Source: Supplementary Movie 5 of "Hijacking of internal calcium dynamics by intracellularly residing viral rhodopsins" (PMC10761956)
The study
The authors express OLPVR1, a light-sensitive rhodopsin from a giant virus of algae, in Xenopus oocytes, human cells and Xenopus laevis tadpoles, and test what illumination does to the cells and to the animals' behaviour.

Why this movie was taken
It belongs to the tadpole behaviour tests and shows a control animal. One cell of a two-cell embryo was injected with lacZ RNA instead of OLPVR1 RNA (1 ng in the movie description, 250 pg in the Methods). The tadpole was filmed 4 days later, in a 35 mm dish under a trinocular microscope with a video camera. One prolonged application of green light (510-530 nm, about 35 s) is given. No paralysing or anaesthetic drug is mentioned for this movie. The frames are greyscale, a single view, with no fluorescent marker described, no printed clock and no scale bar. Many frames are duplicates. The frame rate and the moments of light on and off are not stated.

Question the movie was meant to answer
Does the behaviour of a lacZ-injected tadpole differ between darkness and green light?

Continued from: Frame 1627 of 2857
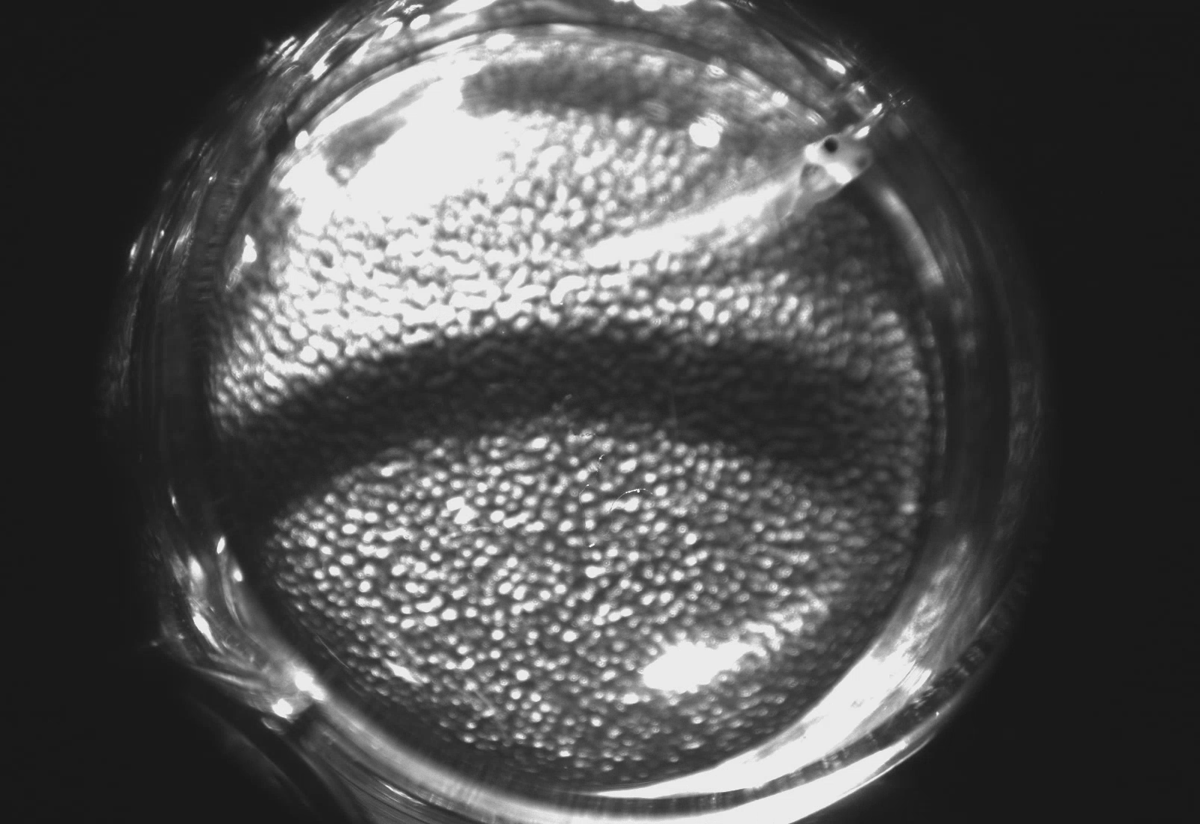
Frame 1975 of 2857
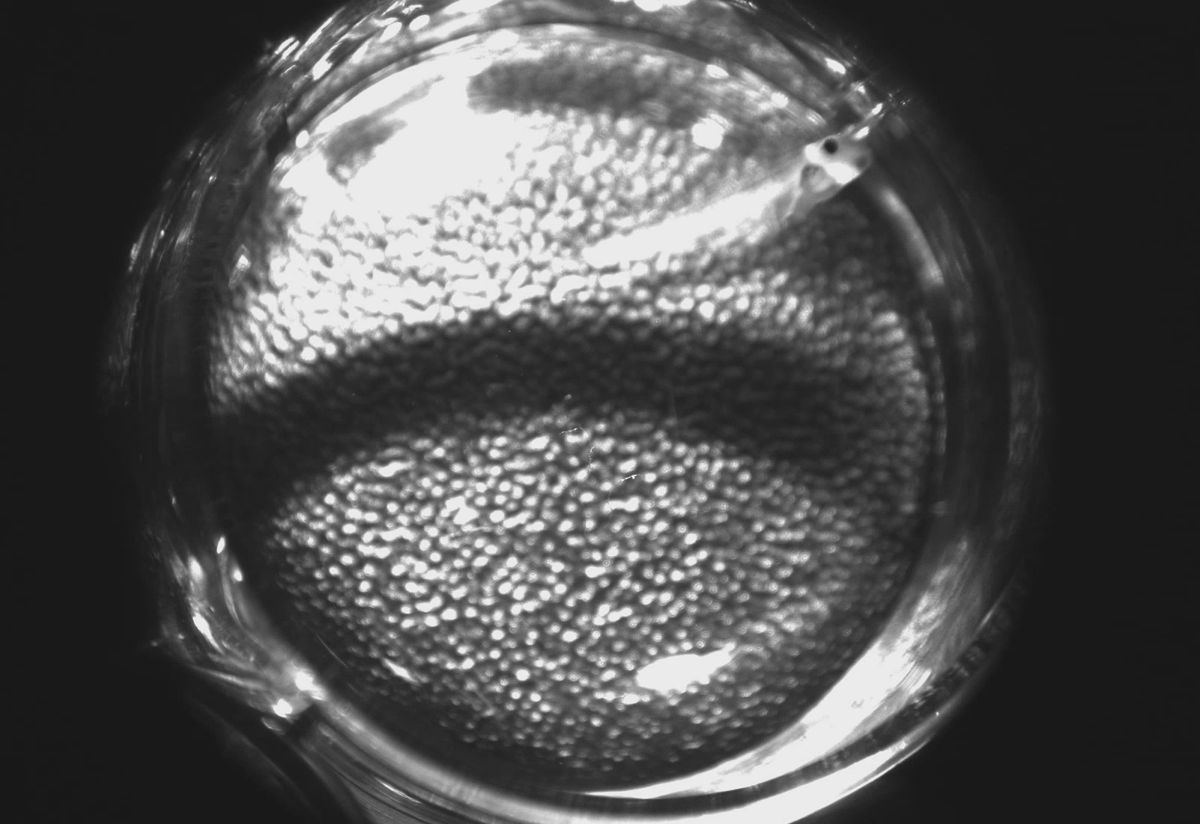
The lacZ tadpole remains at rest in continued light, with its eye at the same point by the wall and its tail along the same straight line, so its trunk muscles show no sign of a swimming bout. The threads in the water shift only slightly, so weak flow probably continues without moving the animal.

The dish is still lit. At roughly 48 frames per second, the exposure has now lasted about 27 seconds, about three-quarters of the stated 35.

The conclusion rests on the long run of lit frames: sustained light on the animal's own photoreceptors has not evidently started locomotion. Its response to light-off remains untested.

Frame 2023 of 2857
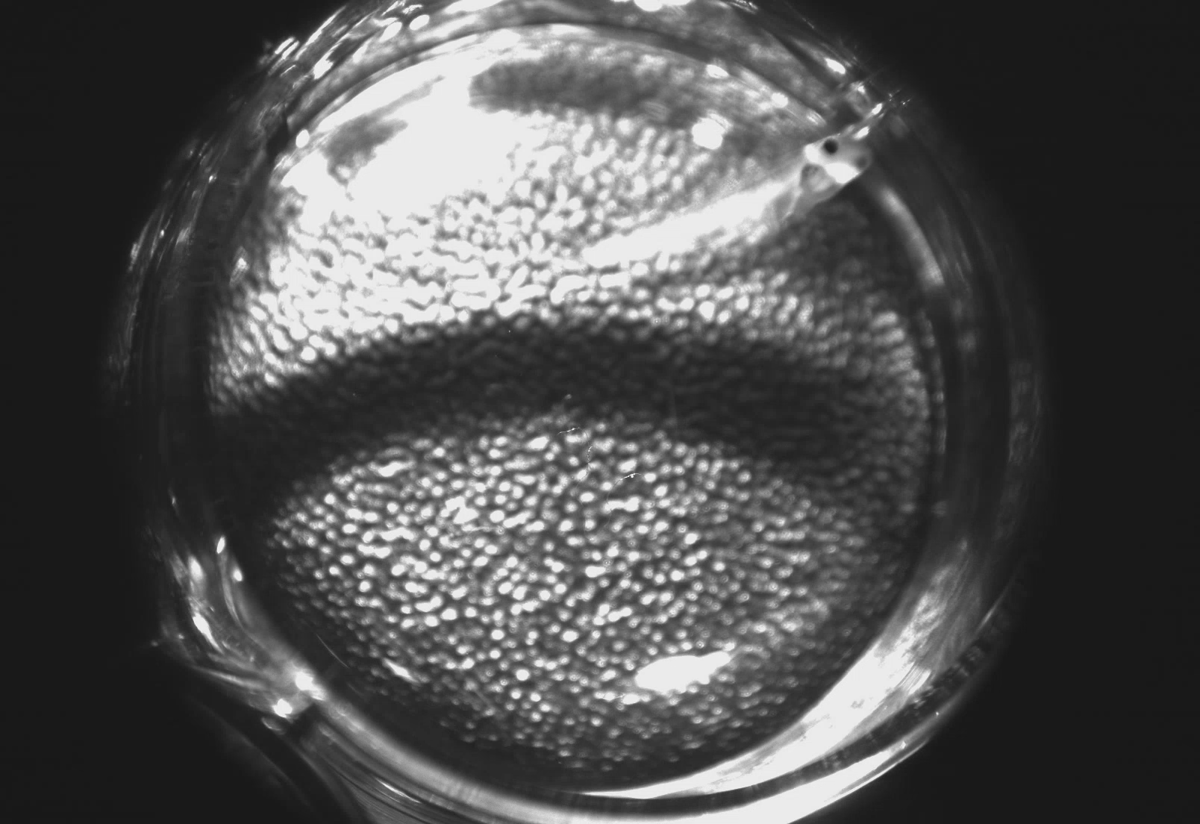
The lacZ tadpole does not visibly change: it rests in continued light with its eye at the same point by the wall and its tail straight along the same line, so the spinal swimming circuit is probably still silent. The stretch is short but closely sampled, which makes a swimming bout unlikely. In young *Xenopus* tadpoles each swimming cycle lasts roughly 50 to 100 milliseconds and bouts usually run for many cycles, so swimming should have caught the tail bent or carried the animal off the wall. A single flick that returned exactly to this pose could still be missed.

The illumination holds steady too, so the tadpole's photoreceptors meet no new brightness step here. The interval therefore adds only to the evidence that sustained light does not start locomotion in this control; the response to light-off is still untested.

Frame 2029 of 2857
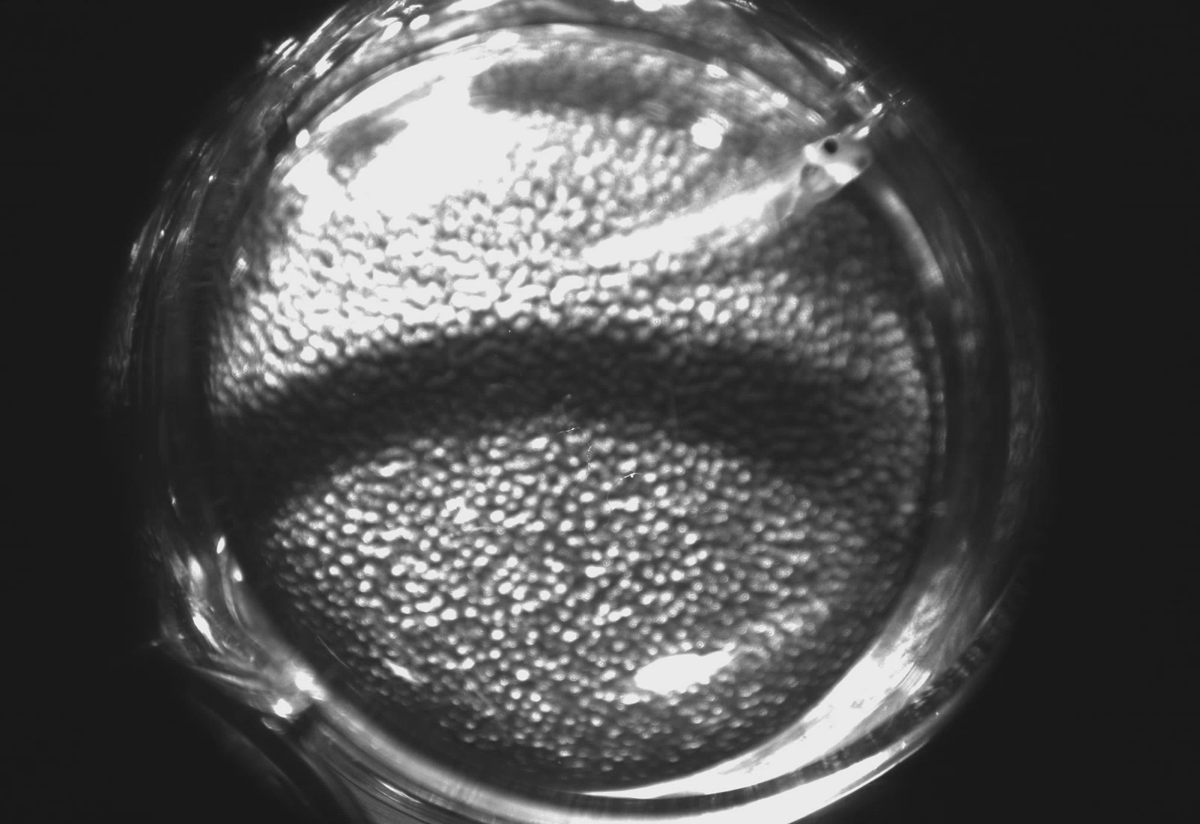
The lacZ tadpole does not visibly change: it stays at rest in continued light, with its eye at the same point by the wall and its tail straight along the same line, so its trunk muscles show no flexion on either side. At roughly 48 frames per second these six frames last only about an eighth of a second. That is long enough for perhaps one or two swimming cycles, but too short to add much to the evidence already gathered.

The lit pattern on the dish shifts or dims very slightly by the last frame, probably from a small lamp movement, while the head, trunk and tail stay well lit. The tadpole's photoreceptors therefore meet no real fall in light, and its response to light-off remains untested.

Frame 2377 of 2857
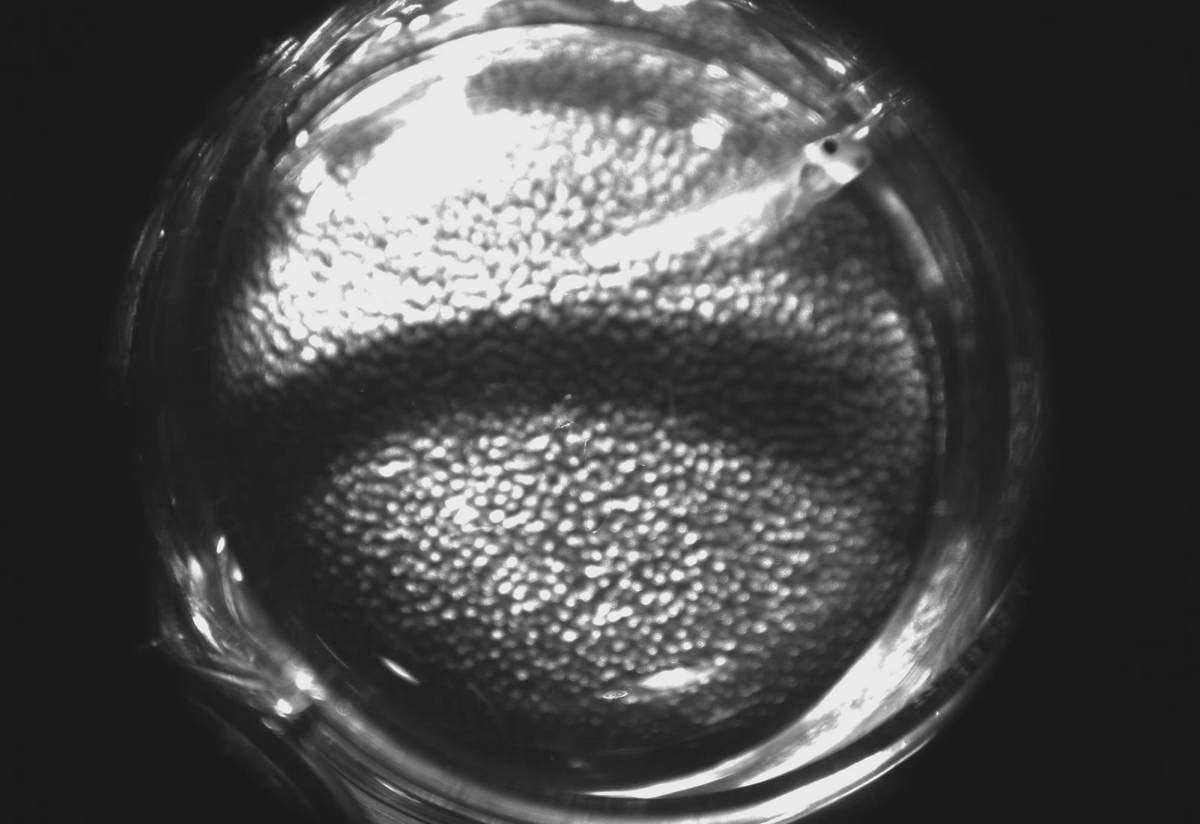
The lacZ tadpole stays at rest in continued light while the edge of the lit area slowly retreats on the far side of the dish. Its eye holds the same point by the wall and its tail keeps the same straight line, so the trunk muscles show no bend and the swimming circuit has probably not been recruited.

The lamp is probably drifting, but the head stays about as bright as before and the trunk and tail remain well lit. The eyes and pineal therefore meet no real dimming here, and an abrupt light-off is still untested.

About 1,680 frames have now passed since light onset, close to the whole of the stated 35-second exposure. The lack of evident locomotion therefore spans nearly all of it.

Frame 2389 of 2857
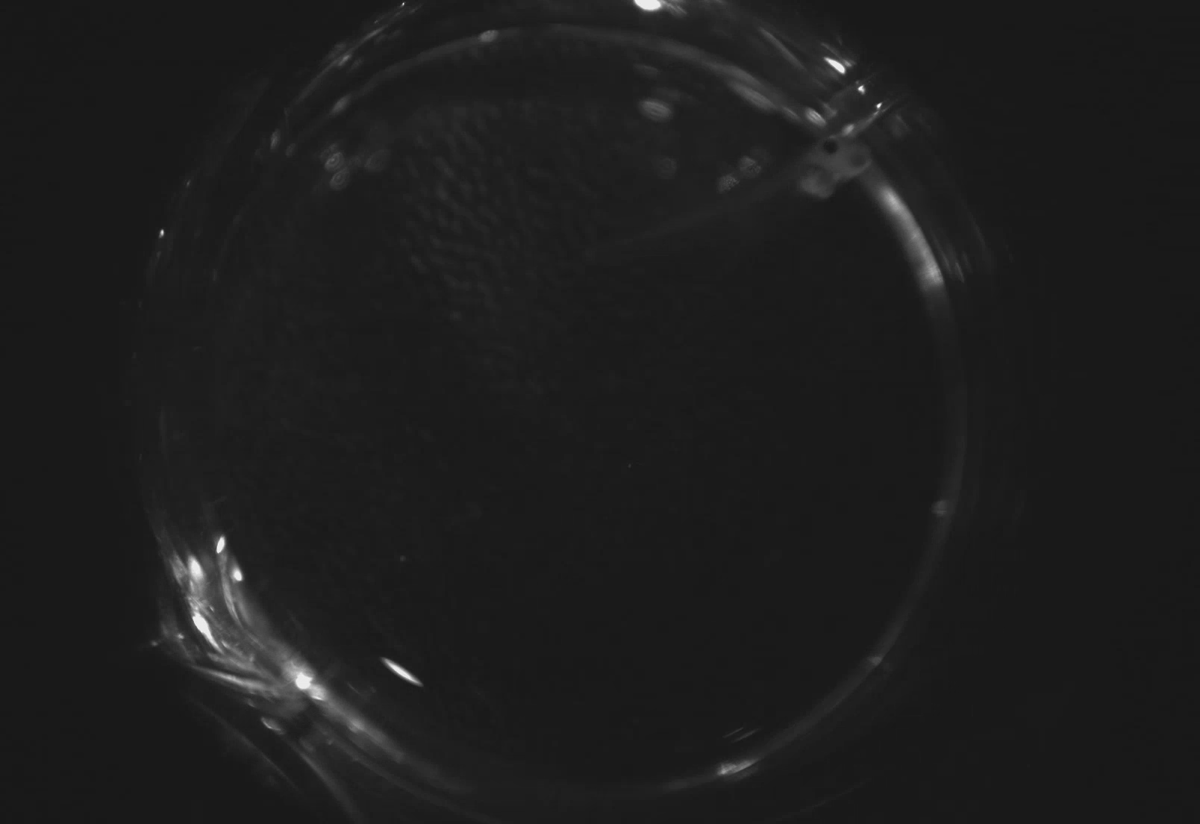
The lacZ tadpole stays at rest as the light goes off, the abrupt dark step that had been missing. The lit area first pulls away from the head side, then the dish falls back to near darkness within a few frames, yet the eye keeps its place by the wall. The faint tail still trails along the same straight line, so the trunk muscles show no visible flexion.

In vertebrate photoreceptors generally, darkness reopens cGMP-gated channels, so the cells depolarize and release more glutamate. In young *Xenopus* tadpoles, this kind of change probably underlies the pineal firing that promotes swimming on dimming. If that pathway is active here, it has not yet visibly recruited the spinal circuit.

About 1,680 frames of light lasting 35 seconds would mean roughly 48 frames per second, so less than about 0.1 second of near darkness has passed. That is too short to exclude a dimming response; the remaining dark frames will test it.

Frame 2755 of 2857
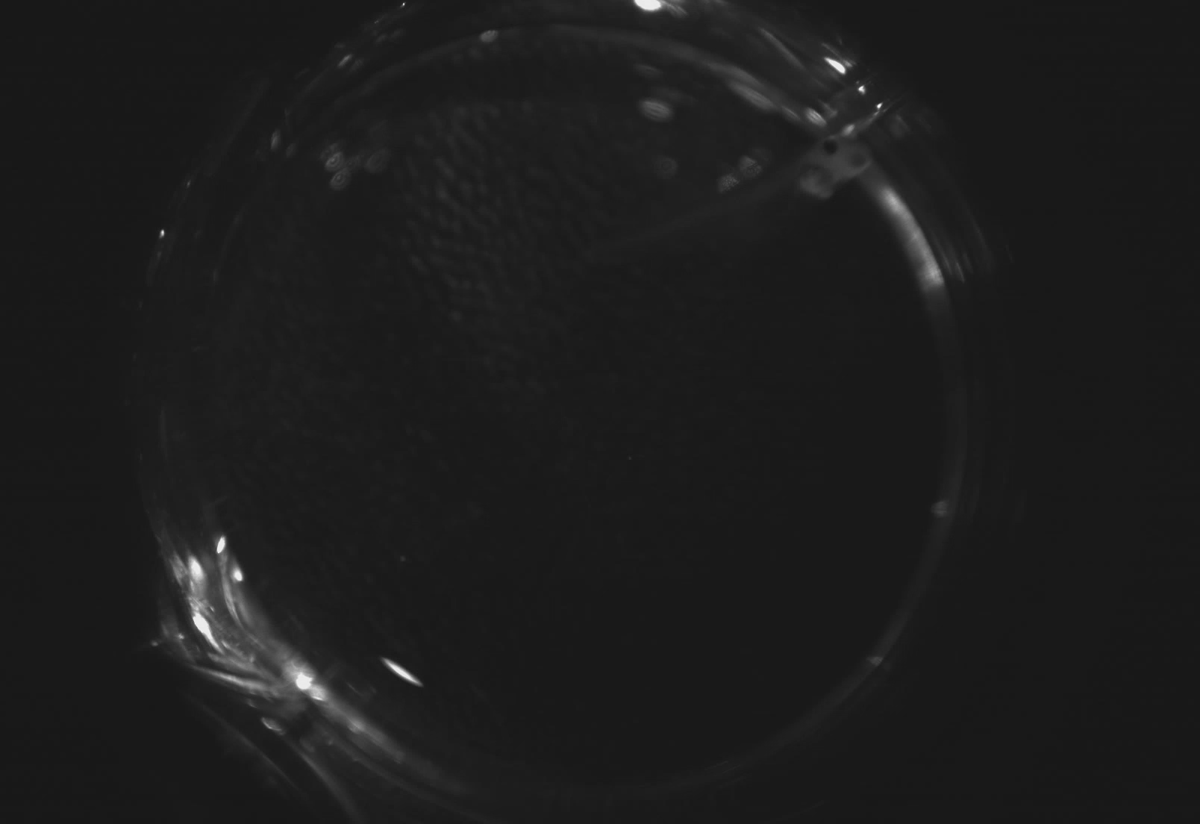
The lacZ tadpole stays at rest in the dark after the light is gone: its eye keeps its place by the wall, and the faint tail still trails along the same line. The last lamp glint disappears within a few frames of frame 2389, so light-off was abrupt. At the rough rate of 48 frames per second, about seven seconds of darkness follow without evident swimming. In hatchlings, dimming starts swimming signals within about 70 to 110 milliseconds [PMC9810627], so a prompt dimming response did not evidently occur here.

The pineal may still have fired. In hatchling *Xenopus*, pressure on the head, as when the animal meets or attaches to a surface, activates trigeminal sensory neurons that recruit GABA-releasing hindbrain neurons, which stop swimming [PMC8699619]; similar inhibition could hold this animal still against the wall. Weak pineal drive at this age is another possibility.

Without OLPVR1, neither light-on, sustained light nor light-off evidently starts locomotion; only the early dark baseline shows swimming and a slow roll. Because the tadpole was already resting when the light came on, it cannot show whether light would suppress swimming.

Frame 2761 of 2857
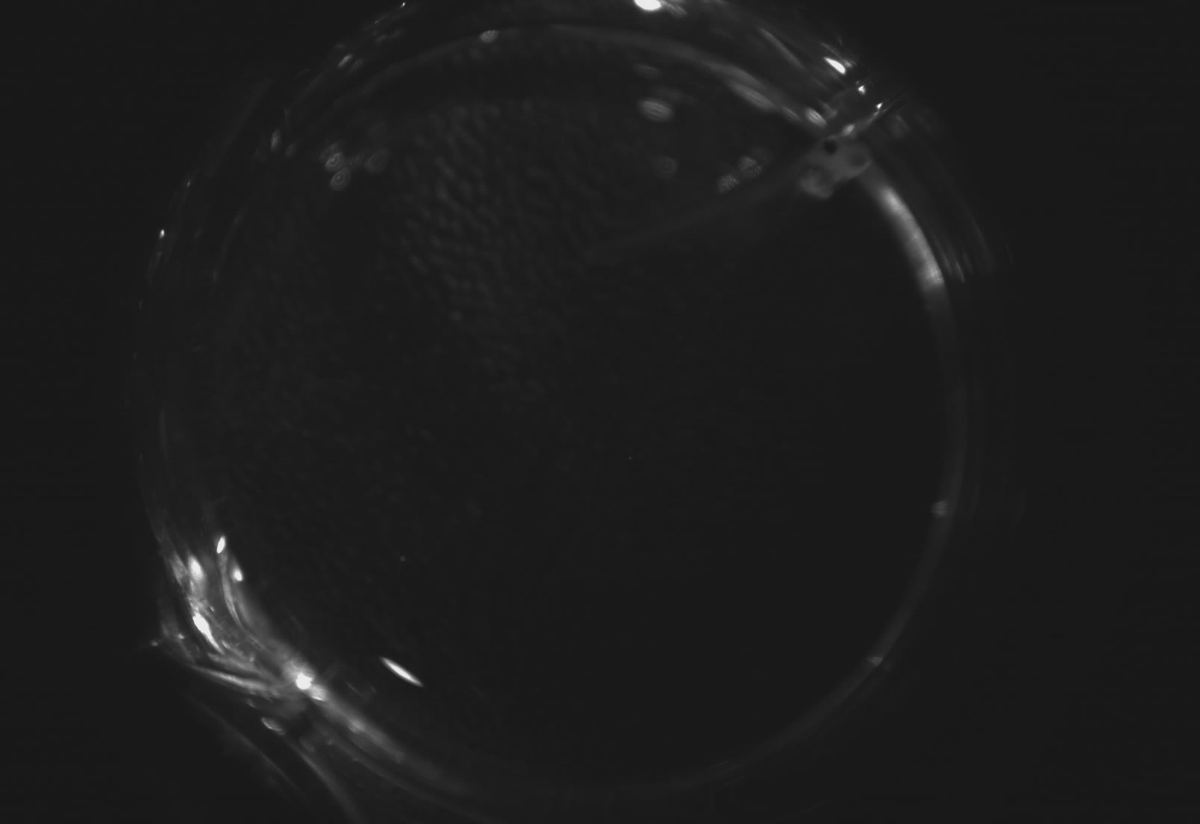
The lacZ tadpole does not visibly change: it rests in the dark with its eye at the same point by the wall and its faint tail along the same line, so the trunk muscles show no flexion and the swimming circuit is probably still silent. At the rough rate of 48 frames per second, these six frames last only about an eighth of a second, perhaps one or two swimming cycles. They therefore add almost nothing to the several seconds of darkness already seen without evident swimming.

The dim tail limits the reading a little, because a slight tremor of its thin tip could go unseen here, whereas a stroke strong enough to shift the head would not. The animal's rest therefore looks the same as just before the light, with no sign of a late rebound into movement.

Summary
This four-day *Xenopus* tadpole can sense light with its own eyes and pineal, whose signals can reach the hindbrain and spinal swimming circuit through the brain. The lacZ RNA should add only β-galactosidase, which does not sense light.

Frame numbers are firm. Seconds assume that the lit stretch lasts 35 seconds, giving about 48 frames per second. In the first dark period (frames 1 to about 695, roughly 15 seconds), the tadpole was swimming as the movie began: its tail bent strongly to alternating sides until about frame 50, with the head at the wall. The strokes then stopped, the tail trailed straight, and the body slowly rolled until about frame 420 to 450. Light rose from frame 696, reached the head in full just after 703, and went off at about 2381 to 2396. Throughout, the head stayed at the wall and the tail kept essentially one straight line; the eye crept by about a fifth of its own width, too little to indicate swimming. In the final darkness, roughly ten seconds, the pose persisted, apart from a slight shift of the eye and front of the head in the last ten frames or so. The swimming circuit was therefore probably silent from about frame 50 onward, although no recording shows this directly.

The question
The movie answers partly. The tadpole swam in the dark at the start and had already stopped about 13 seconds before the light, so light neither started nor ended that bout. I saw no swimming at light-on (frames 696 to 715), in sustained light (715 to 2377), or after light-off (2389 to 2857). Green light did not evidently start locomotion in this lacZ tadpole, and its early strokes show that inability to swim is not the reason. By contrast, an OLPVR1 tadpole in a companion movie, also resting at the wall, left its place during the light.

Because this animal was already resting, it cannot show whether light suppresses swimming. One animal, one exposure and sampling every few frames also leave brief twitches possible.

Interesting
First, the swimming bout ended with the head at the wall, and the body then rolled (frames 1 to about 450). In hatchlings, head pressure stops swimming through trigeminal neurons and GABA-releasing hindbrain neurons, and swimming helps keep the body upright [PMC8699619]. I am confident of the bout and the roll, but wall contact as the cause of stopping is a guess. High-speed filming of tadpoles meeting a wall, with and without GABA-receptor block or trigeminal lesion, would test it.

Second, light-off triggered no evident prompt swimming (frames 2389 to 2761), although dimming excites swimming through the pineal in younger tadpoles, with signals within about 70 to 110 milliseconds [PMC9810627]. Weaker pineal drive at this age or inhibition from head contact could explain this. The slight head shift at the very end comes nine seconds later, too late for a prompt response; it may be spontaneous. Repeated dimming of attached and free siblings, with pineal recordings or removal, would separate these.

Third, threads in the water drifted while the body stayed put, and the drift appeared to slow (frames 715 to 2377). Water left moving by the early swimming would slow in this way; skin multiciliated cells or warming are also possible, so my confidence is low. Tracer beads in dishes with and without a tadpole, plus a cilia-deficient tadpole, would test it.

